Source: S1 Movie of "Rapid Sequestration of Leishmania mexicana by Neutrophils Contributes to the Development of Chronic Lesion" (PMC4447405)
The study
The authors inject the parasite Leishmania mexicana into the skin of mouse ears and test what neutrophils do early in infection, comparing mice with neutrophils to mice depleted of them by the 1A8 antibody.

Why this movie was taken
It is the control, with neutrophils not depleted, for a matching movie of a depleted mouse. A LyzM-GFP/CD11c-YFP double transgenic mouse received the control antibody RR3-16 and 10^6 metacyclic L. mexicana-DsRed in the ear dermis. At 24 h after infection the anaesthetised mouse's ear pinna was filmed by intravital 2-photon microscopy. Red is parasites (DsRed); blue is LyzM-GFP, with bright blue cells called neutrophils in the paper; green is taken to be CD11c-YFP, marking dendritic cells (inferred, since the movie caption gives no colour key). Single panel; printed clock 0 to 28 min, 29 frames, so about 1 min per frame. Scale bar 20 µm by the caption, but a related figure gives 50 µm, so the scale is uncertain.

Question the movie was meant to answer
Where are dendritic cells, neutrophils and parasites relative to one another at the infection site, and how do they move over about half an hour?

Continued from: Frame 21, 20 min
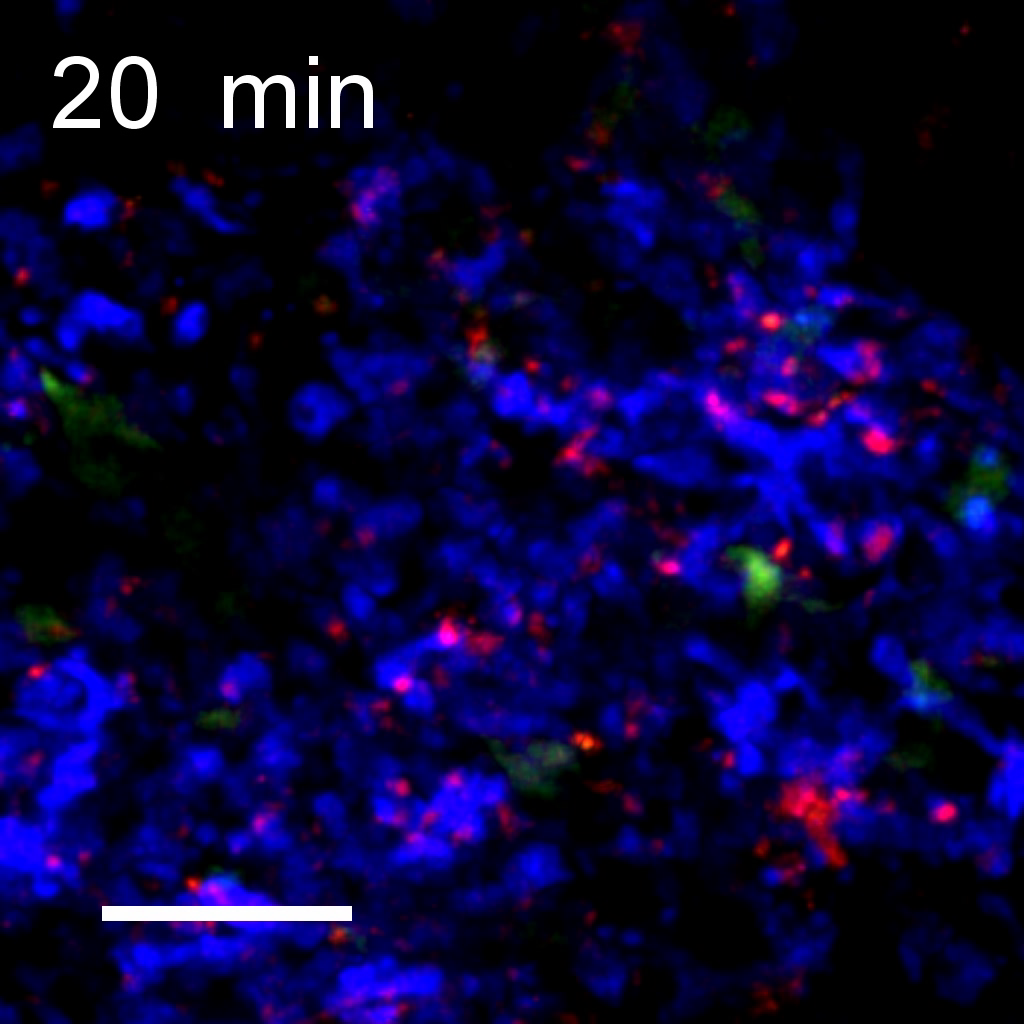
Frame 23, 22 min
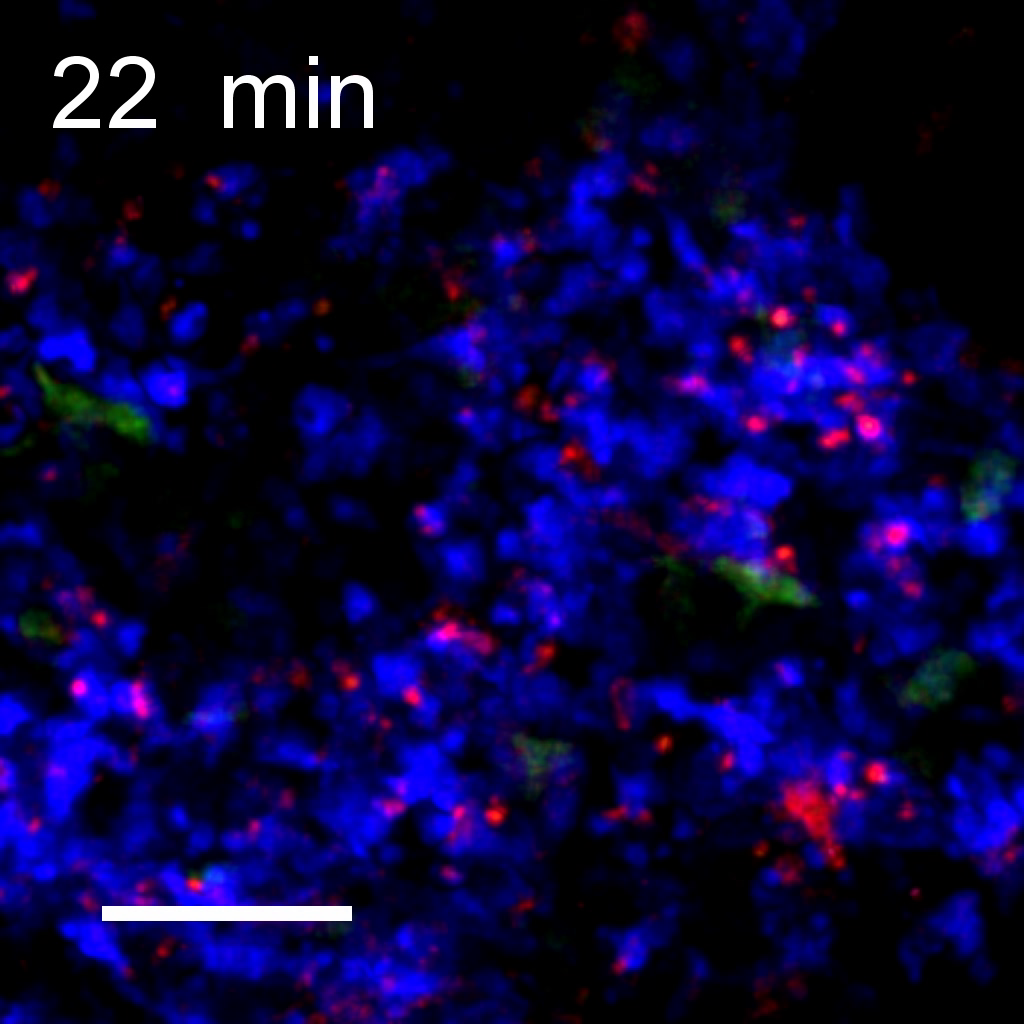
The spindle-shaped DC puts its arms out again while its body stays anchored, so the shortening at 20 min was reversible, more like probing than lasting withdrawal. It becomes star-shaped by 21 min, with several short processes, then flattens back into a spindle by 22 min with faint projections beyond its near end. Some of this could still be the cell tilting through focus.

The DsRed spot on its upper flank barely moves for these two minutes. It sits in a notch between two DC processes at 21 min and against the DC's edge at 22 min, which makes sustained contact more plausible, but it remains outside the visible DC body.

The branched LyzM-GFP profile breaks into a curved piece and then a compact mass by 22 min, while LyzM-GFP cells with DsRed abut the DC. This fits several briefly touching, mobile cells. In the neighbouring cluster, LyzM-GFP cells pack closely among bright DsRed spots, some overlapping and possibly internalised. The dense parasite patch again stays put.

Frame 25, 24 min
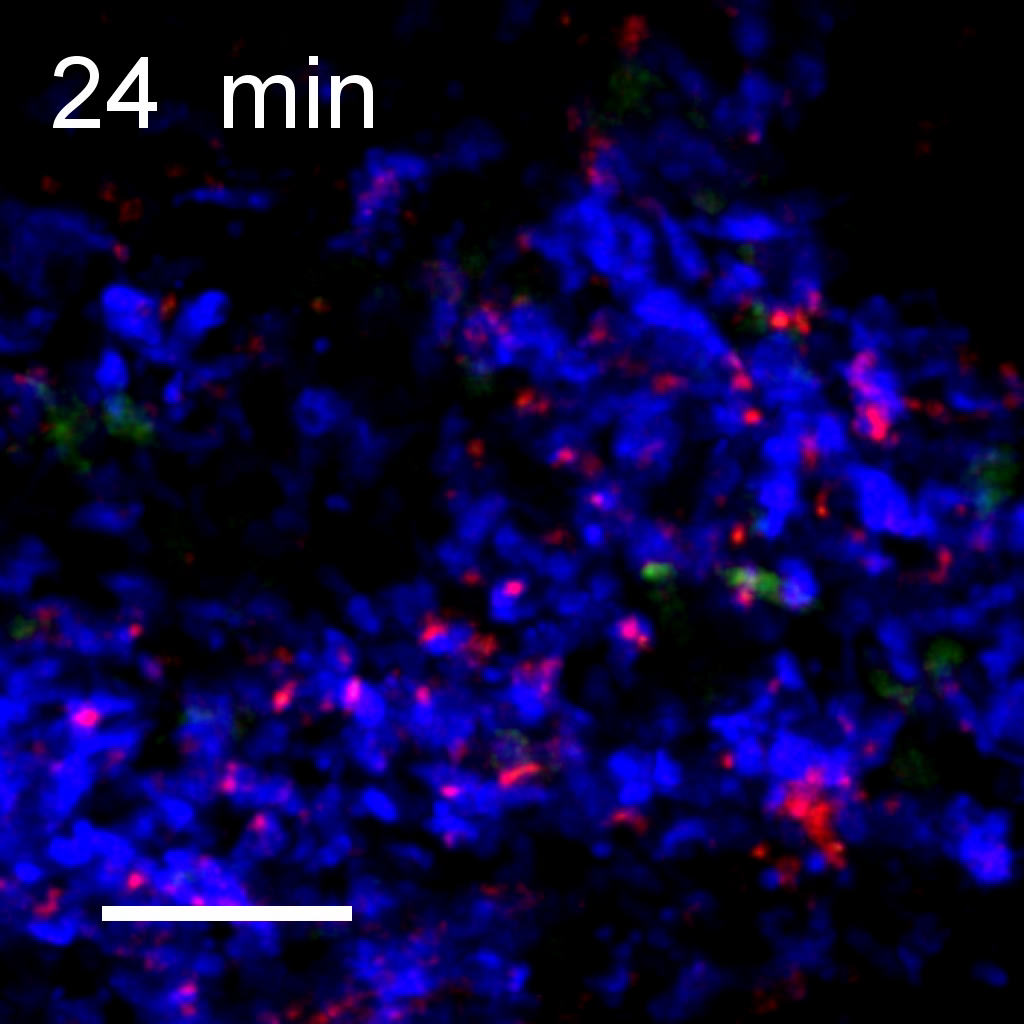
The spindle-shaped DC keeps its station while changing form: at 23 min it arches a thin process from its near end, and by 24 min it shows only two bright pieces. A LyzM-GFP cell now covers its far arm, but nothing obvious covers the middle, so the link has probably thinned or tilted out of focus. Three other CD11c-YFP cells also dim or break up, so a small tissue shift in depth may contribute.

The DsRed spot on this DC's upper flank can no longer be followed with confidence; DsRed there overlaps LyzM-GFP at 23 min, favouring carriage by a phagocyte over lasting attachment. Another DsRed spot touches the DC's lower edge at 24 min.

The neighbouring parasite-rich cluster loosens as long LyzM-GFP profiles replace compact ones, consistent with polarised crawling. A DsRed spot seems to cross the cell-poor gap, overlapping LyzM-GFP by 24 min. LyzM-GFP cells mass again beside the unmoving dense patch.

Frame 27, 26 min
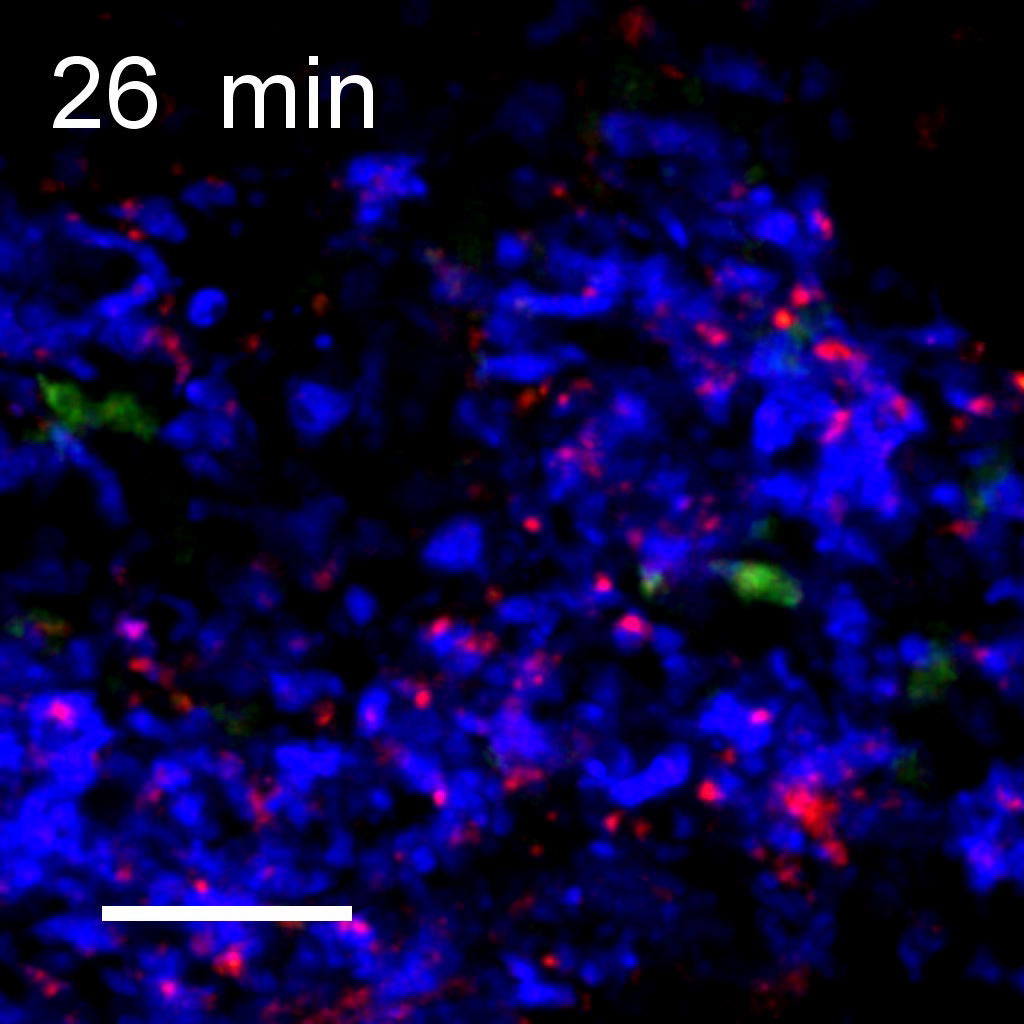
The spindle-shaped DC loses its LyzM-GFP cover, but its two bright parts stay separate. By 25 min the cell over its far arm has gone, exposing a smooth, tapered profile that keeps its length and position through 26 min. Since the gap has now lasted three frames, the near piece may belong to a second DC, though a thin link out of focus remains possible. The DsRed spot on the lower edge is gone by 25 min, so that contact was brief or only overlap, while a LyzM-GFP cell with DsRed partly covers the near piece by 26 min.

Another DC, beside the cell-poor gap, brightens into one elongated cell, so its earlier break-up was probably masking or a focal shift.

Below the near piece, the DsRed that crossed the gap now overlaps a LyzM-GFP cell and barely moves for two minutes, consistent with a parasite-carrying phagocyte that has paused. Beyond the DC, separate LyzM-GFP cells merge into a large mass bordered by DsRed. It extends a parasite-rich cluster that has been gaining LyzM-GFP cells since about 12 min, so this looks like sustained local accumulation and not a passing contact. LyzM-GFP cells also stay massed around the unmoving dense patch.

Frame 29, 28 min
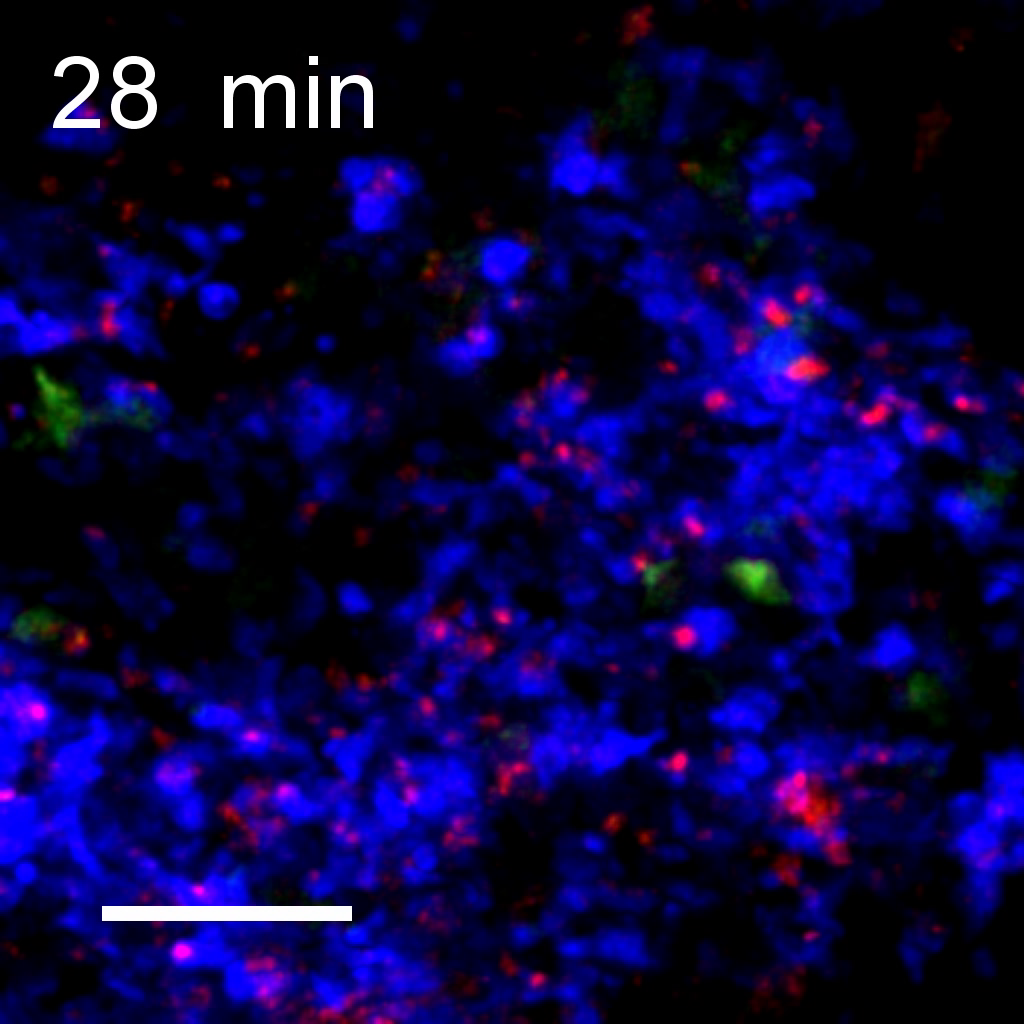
The parasite-associated LyzM-GFP cells keep moving among the slower DCs until the end. The DsRed-bearing cell that paused moves on: its DsRed shifts under the gap between the two CD11c-YFP pieces by 27 min, and by 28 min it sits at one edge of a compact LyzM-GFP cell. Another DsRed spot moves stepwise to the near piece and touches its edge at 28 min, but engulfment is not shown.

That piece is uncovered by 27 min, then broadens and dims, while the far piece becomes compact and angular. Their gap persists without obvious cover, favouring two DCs. The brightest core of the LyzM-GFP mass beyond them loosens at 28 min, but the surrounding cluster is at its most extensive, so its cells are rearranging and not leaving. The dense parasite patch stays put.

Over 28 minutes, then, LyzM-GFP cover rises from about a fifth to two-fifths of the field and DsRed area about doubles, with no rise in CD11c-YFP. Parasites lie mainly among mobile LyzM-GFP cells. DCs reshape, one crawls and one is lost from view, and most apparent contacts are brief; a small DC at the field's edge again has DsRed overlapping or beside it. Whether neutrophils restrict DC access to parasites needs the depleted mouse.

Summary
Skin infected for 24 h with *L. mexicana* holds a dense myeloid infiltrate that turns over and builds up around parasites. LyzM-GFP cells, the brightest being neutrophils in the paper, reshape and change neighbours within a minute. Their cover grows from about 21% to 40% of the field in 28 min and DsRed area doubles, while CD11c-YFP does not rise. Some regions lose LyzM-GFP cells as others fill, so this is not a uniform change in brightness; recruitment is likely, but a slow depth shift could contribute. Crowding at the dense DsRed patch peaks at 11 min, subsides, then partly returns, whereas one parasite-rich cluster keeps gaining LyzM-GFP cells from about 12 min to the end. A DsRed-capped LyzM-GFP cell covers about a quarter of a scale bar per minute (17 to 19 min), direct-looking evidence of phagocyte cargo.

The presumed DCs are sparse and slower. The spindle-shaped DC crawls about 0.4 scale bar between 8 and 20 min, then stays, while the dense patch is fixed, so tissue drift is unlikely. Its lost outer arm was probably a second DC: CD11c-YFP signal returns there from 10 min and remains as the spindle leaves. CD11c-YFP signal typically halves where a bright LyzM-GFP cell crosses, so part of the DC reshaping is masking. A branched DC dims as LyzM-GFP cells crowd it from 6 min and is absent from 15 min on.

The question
The movie answers this partly. By area, 44 to 78% of DsRed overlaps LyzM-GFP, about double what LyzM-GFP cover alone predicts, and CD11c-YFP overlaps little of it. LyzM-GFP cells move fastest; DCs probe and shift slowly. Most apparent DC contacts last one to a few minutes (17, 21 to 22, 28 min), but a small DC at the field's edge overlaps or adjoins DsRed from 0 to 17 min and again at the end.

Overlap in depth cannot be separated from contact or uptake, one-minute sampling loses cell identities, and dim LyzM-GFP cells may be monocytes or macrophages. DC identity and scale are uncertain. The paper's matching depleted movie shows far more CD11c-YFP, yet so does its movie of a non-depleted CD11c-YFP mouse, so the sparse DCs here cannot be credited to neutrophils from single fields. Replicates with matched reporters and display are needed.

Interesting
1. The dense patch stays fixed and about equally bright throughout, and its DsRed overlaps LyzM-GFP less than other DsRed does. It could be parasites in LyzM-GFP-low resident cells, dead material or autofluorescence. In *L. major* sand-fly infection, dermal macrophages hold many early parasites (PMC7660907). Immobility is clear; its cause is not. Staining for dermal macrophage markers, a viability reporter and uninfected controls would test this.

2. The growing parasite-rich cluster overlaps faint CD11c-YFP signal, visible near its site from 0 min. A DC might help hold the cluster, or monocyte-derived cells might express both reporters. Confidence is low, because GFP and YFP spectra overlap. Single-reporter controls, flow cytometry and DC depletion would help.

3. Two DCs crossed by LyzM-GFP cells fare differently: the spindle-shaped one crawls on, and the branched one vanishes with DsRed over it at 12 min. The first may be responding to neutrophils or parasites or migrating independently; the second may be dead, out of focus or masked. Both changes are fairly secure; their causes are unknown. Three-dimensional tracking at shorter intervals with a death reporter, with and without neutrophils and in uninfected ears, would separate these.

